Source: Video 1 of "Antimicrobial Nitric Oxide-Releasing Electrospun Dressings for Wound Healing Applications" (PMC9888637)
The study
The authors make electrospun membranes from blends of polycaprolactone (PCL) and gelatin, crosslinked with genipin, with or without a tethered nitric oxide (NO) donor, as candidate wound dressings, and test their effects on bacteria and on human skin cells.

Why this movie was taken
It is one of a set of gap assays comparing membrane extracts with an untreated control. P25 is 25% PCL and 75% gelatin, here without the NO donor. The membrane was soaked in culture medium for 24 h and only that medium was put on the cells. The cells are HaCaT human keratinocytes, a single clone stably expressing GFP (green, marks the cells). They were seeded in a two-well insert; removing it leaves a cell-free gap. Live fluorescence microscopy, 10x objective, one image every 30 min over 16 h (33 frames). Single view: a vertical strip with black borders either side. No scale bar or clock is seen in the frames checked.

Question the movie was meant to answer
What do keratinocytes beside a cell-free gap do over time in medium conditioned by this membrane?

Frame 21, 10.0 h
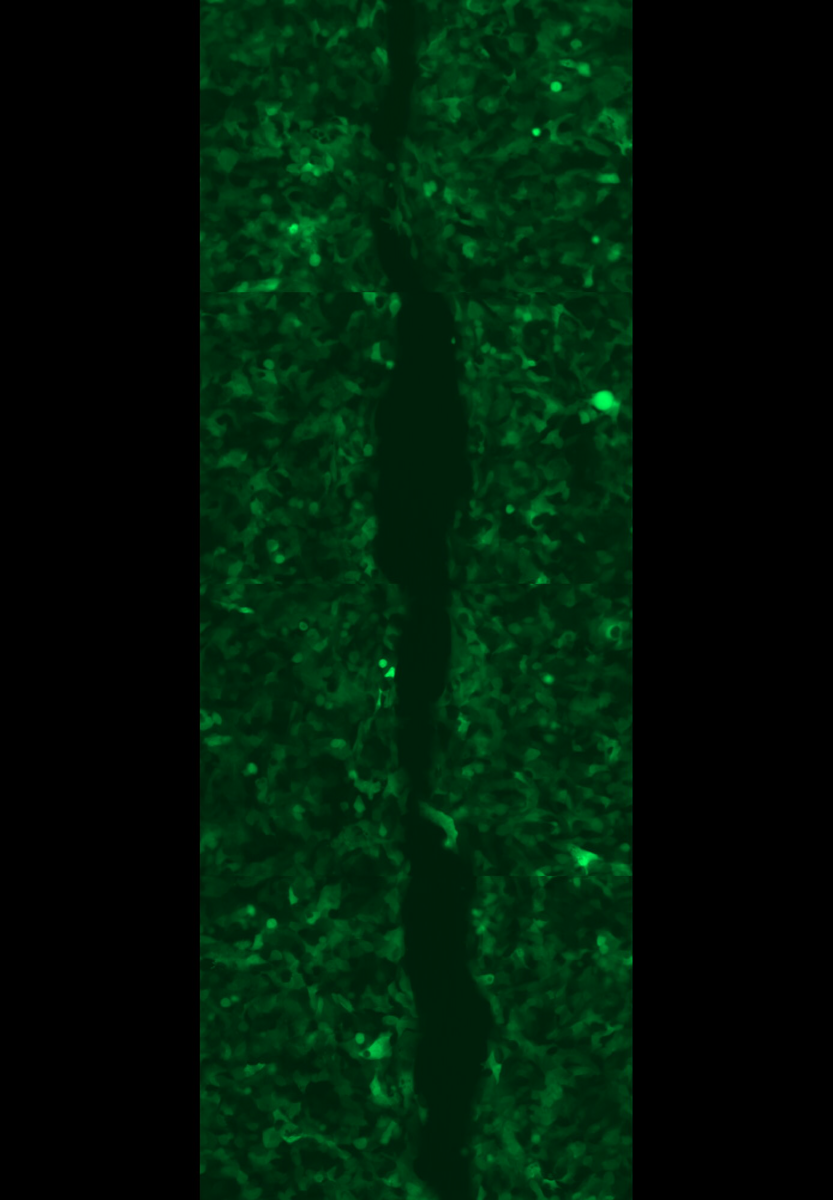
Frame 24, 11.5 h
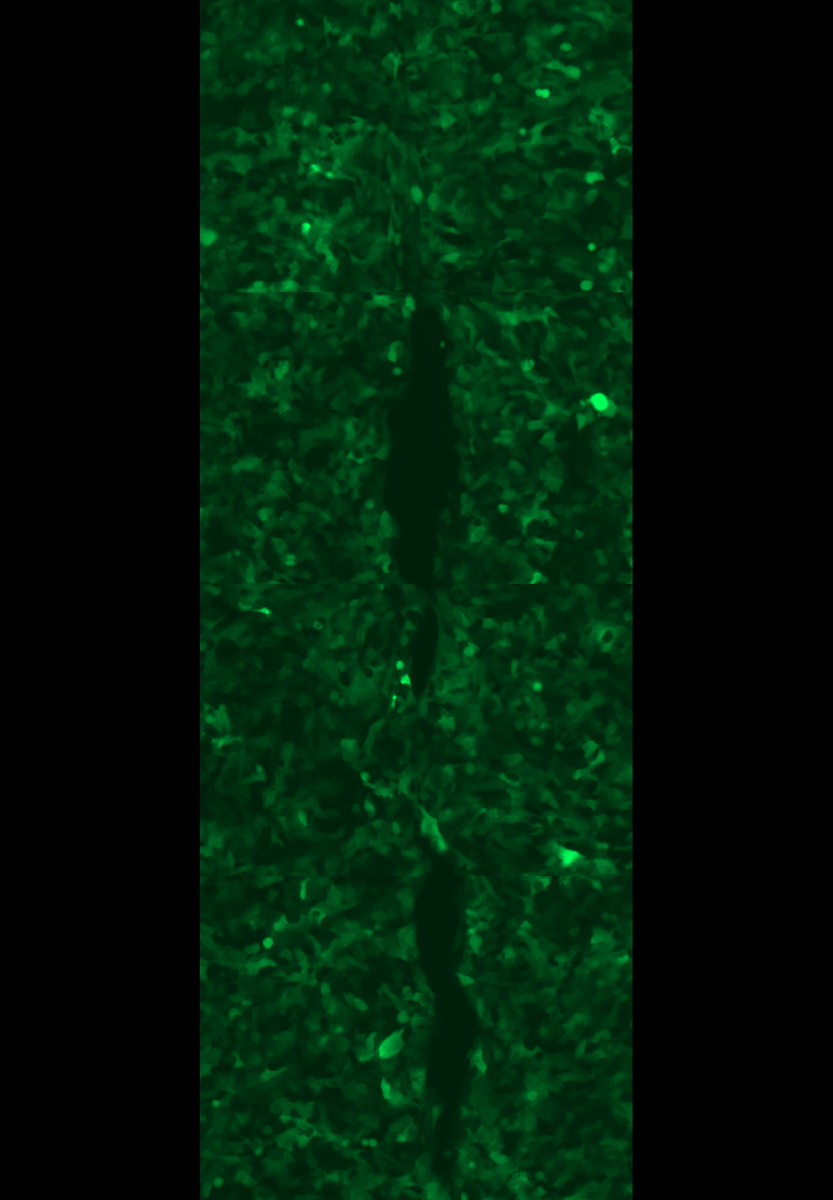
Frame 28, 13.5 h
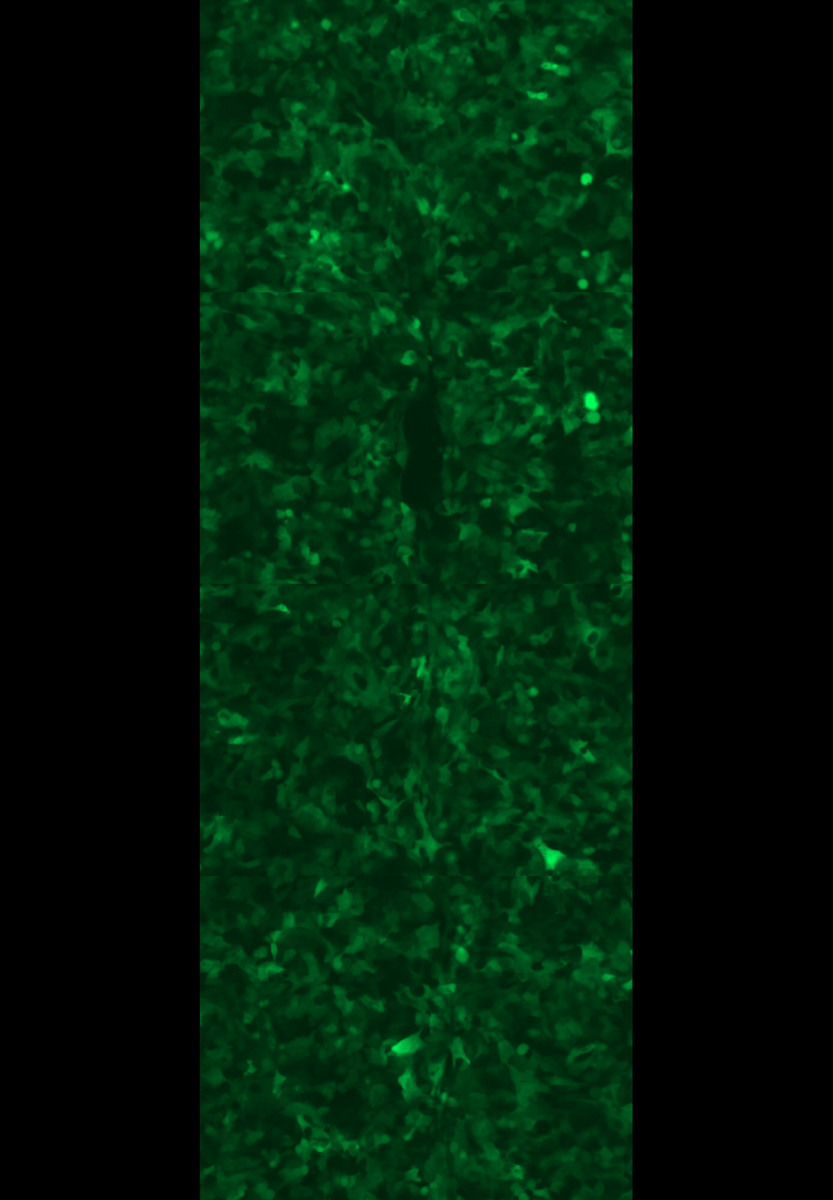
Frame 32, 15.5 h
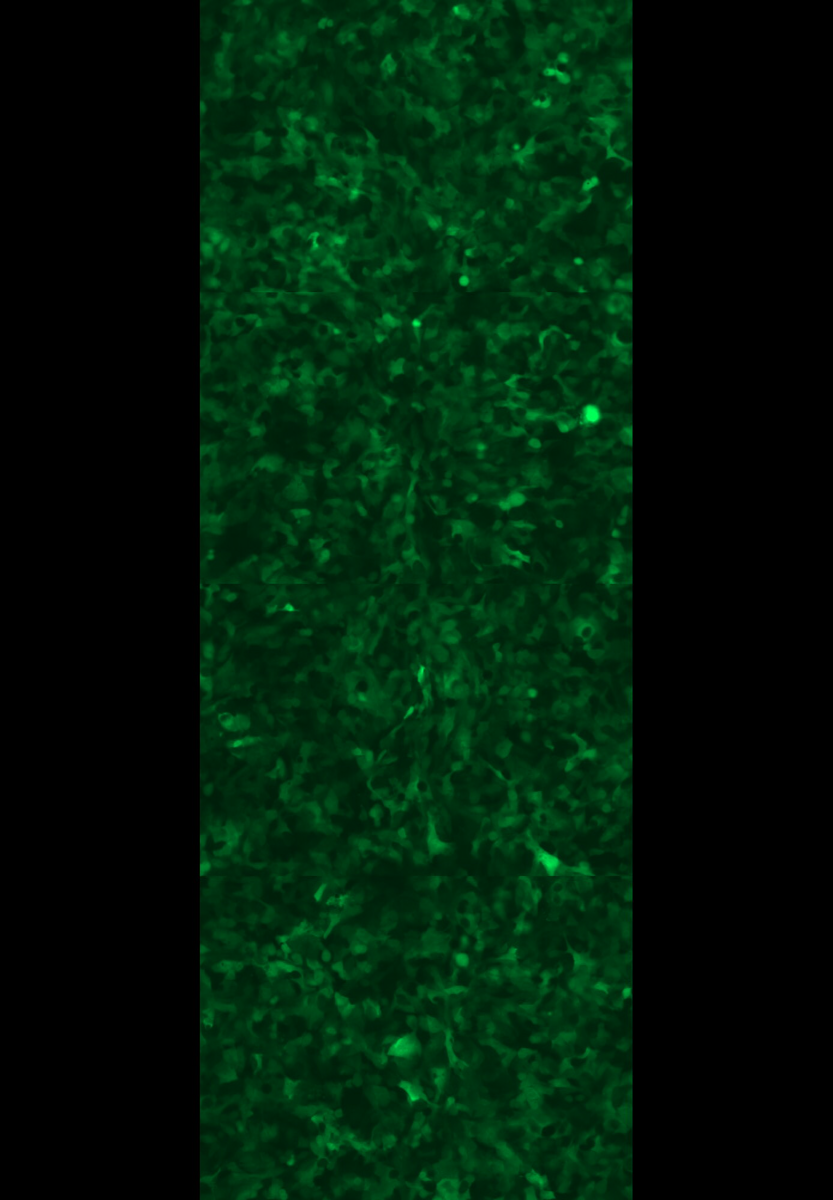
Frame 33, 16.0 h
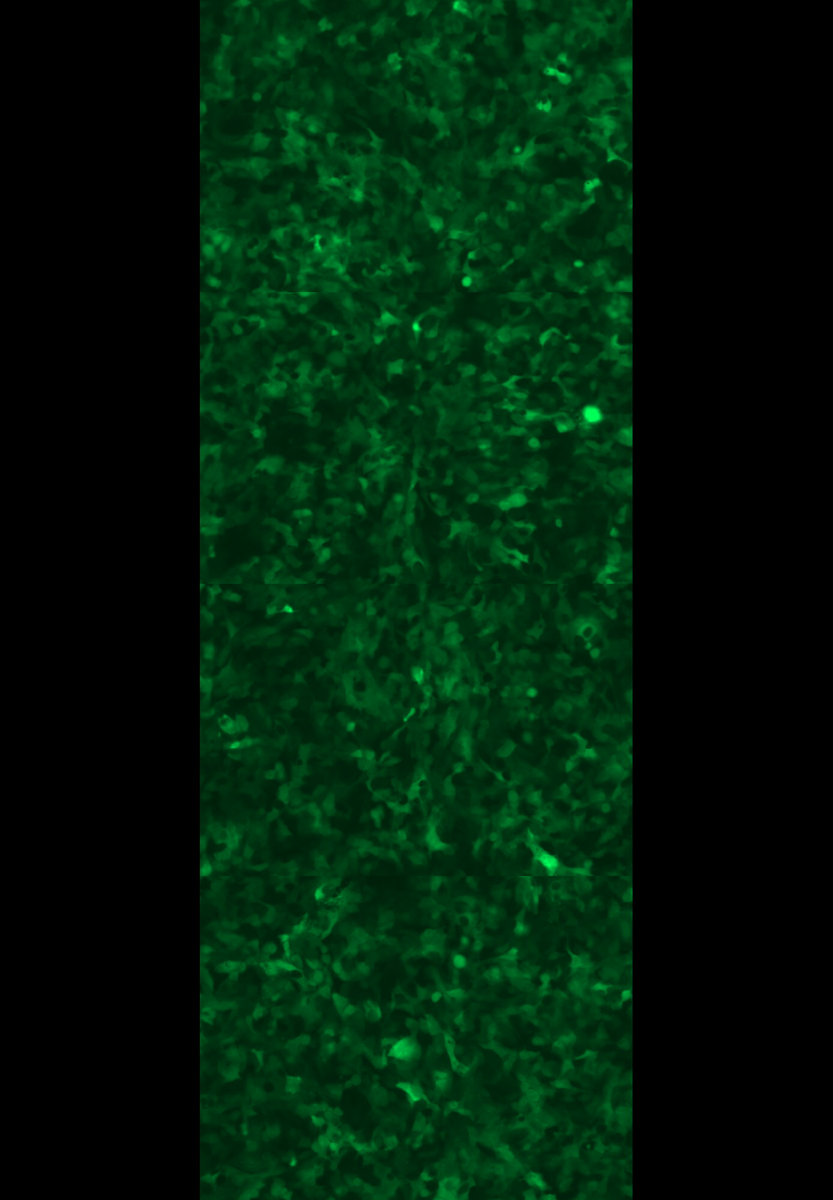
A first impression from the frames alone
Giant rounded cell becomes two-lobed and then single again: neighbour loss, engulfment, or failed cytokinesis. Frames show a very large cell that migrated in while flat, rounded by 8.5 h, became two-lobed at about 13.5 to 15 h, and was a single body at 15.5 to 16 h, lying slightly toward where the lower lobe had been. The notes favour a separate neighbour that died. The same sequence also fits a giant, possibly polyploid cell held for hours in mitosis whose cleavage regressed, or engulfment of the lower body. It is established that prolonged mitosis can end in slippage or failed division; which applies here is inference. The granular look of the lower lobe favours death.

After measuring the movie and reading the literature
One giant skin cell rounds, sheds and shrinks
In one movie a single very large skin cell balled up and shrank as bright fragments appeared beside it, while a dimmer body attached from the start balled up later and disappeared; the two-lobed look was not made by a splitting cell, but death and engulfment of the dimmer body cannot be told apart.

The fate of the lower body, the point on which the first reader's three options turn, could not be settled: there is no nuclear, membrane or death marker, frames are 30 min apart, and the display clips at 255. What follows concerns one cell in one of six movies.

A very large keratinocyte enters from the right edge while flat and balls up between 8.0 and 8.5 h, about 45 um across by the figure's scale bar (my estimate). It looks two-lobed at 13.5-15 h and single at 15.5-16 h, as reported.

Full resolution changes the reading in two ways. The lower lobe is not made at 13.5 h. A dimmer flap lies under the ball from its first round frame and is followed to 13 h, when it rounds up itself. The bright part hardly changes at that step (195 to 199 pixels), so it was not cut in two; this speaks against failed cleavage. Second, between 11.5 and 13 h granular material appears to the giant's left as its bright area falls 45% from its 10 h value. Shedding is the simple reading, though a neighbour's material is not excluded.

At 15 h the lower body is smaller, brighter and irregular; by 15.5 h it is gone, with dim granules beside the remaining bright body. I infer a dying body. It may be a neighbour or a lagging lobe of the same giant: no seam is visible before rounding.

Some measurements go against a clean loss. When the lower body vanishes the upper one grows from 197 to 232-243 pixels and its signal rises by 6-8k of the 16.7k that disappeared. Total signal fits overlap or uptake; the saturated-pixel count (57, where overlap predicts 102-145) fits loss. Uptake stays possible, at about 12-14%. Long rounding alone is no sign of death: in two other movies round bright bodies persisted for hours and then flattened or blended with a spread cell.

The full sequence was not found among the large bright tracks inspected in five other movies, including the presumed control. This says nothing about the extract.

The paper reports gap closure and bulk viability only. Nearest opened work covers HaCaT cell fates under cisplatin, death against slippage in mitotic arrest, and uptake of dead cells by normal lines. What remains is one undiagnosed example of known events, useful mainly for correcting the division-like appearance.

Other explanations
1. Uptake of the lower body, or the upper body sliding over it (about 32% together; uptake alone about 14%). For: the bright body moves about 10 px toward the lower body's place while the local background shifts at most 0.7 px; it grows and brightens exactly then; total signal fits overlap. Against: 57 saturated pixels where overlay predicts 102-145; dim granules remain outside. Untested: membrane or z-stack.
2. Failed cytokinesis (about 8%). For: two lobes become one, and the one is slightly larger than the upper lobe. Against: the lower part was already there when the cell rounded, at lower brightness, so the bright ball was not split at 13.5 h: its upper part is 195 px2 at frame 27 and 199 at 28. Not fully excluded, because the flap may belong to the same cell. Untested: chromatin.
3. Long mitotic arrest ending in death or slippage: a possible cause within the best reading. Untested: chromatin.
4. Blend of a flat cell and a round cell lying on it, with no death (about 5%). For: rounded bodies elsewhere blend with spread cells.
5. Focus or stitching artefact (about 5%). Tile seams exist, but neighbours do not jump at frames 31-32.

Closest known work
Nearest opened: PMC5029634, live imaging of cell fates in HaCaT and UM-SCC-38 after cisplatin; cells die in interphase or in prolonged mitosis (126 min on average for UM-SCC-38 dying in mitosis). Same: HaCaT, time-lapse, death as an outcome. Differs: drug treated, no giant cell with an attached second body.
PMC3006339 (opened): death against slippage in mitotic arrest. Same: two fates of long rounding. Differs: cancer lines, anti-mitotic drug, phase contrast.
PMC6695441 (opened): uptake of dead cells by 21 normal cell lines. Same: homotypic uptake by non-professional phagocytes. Differs: heat-killed, dye-labelled cells.
Abstracts only: PMC4891019 (cytokinesis regression) and PMC9957731 (polyploid giant cancer cells), a check.
Left as new: only this single undiagnosed example; no new mechanism.

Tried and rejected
GFP conservation with simulated clipping: undecided, total and saturation disagree. Seam between giant and flap before rounding: none seen at frames 13-17, so a separate neighbour is not proven. Long rounding as a sign of death: weakened by two bodies elsewhere that rounded for hours and later flattened or blended. My earlier statement that lifetimes of small round bodies (about 80% of tracks last 2 frames or fewer) support death is withdrawn; those tracks break easily. My earlier use of a 'none in the control' count is narrowed: it depended on the size cut. Second bright giant in this movie (594,856): stays angular and flat. Checks failed or used a wrong crop and were redone.

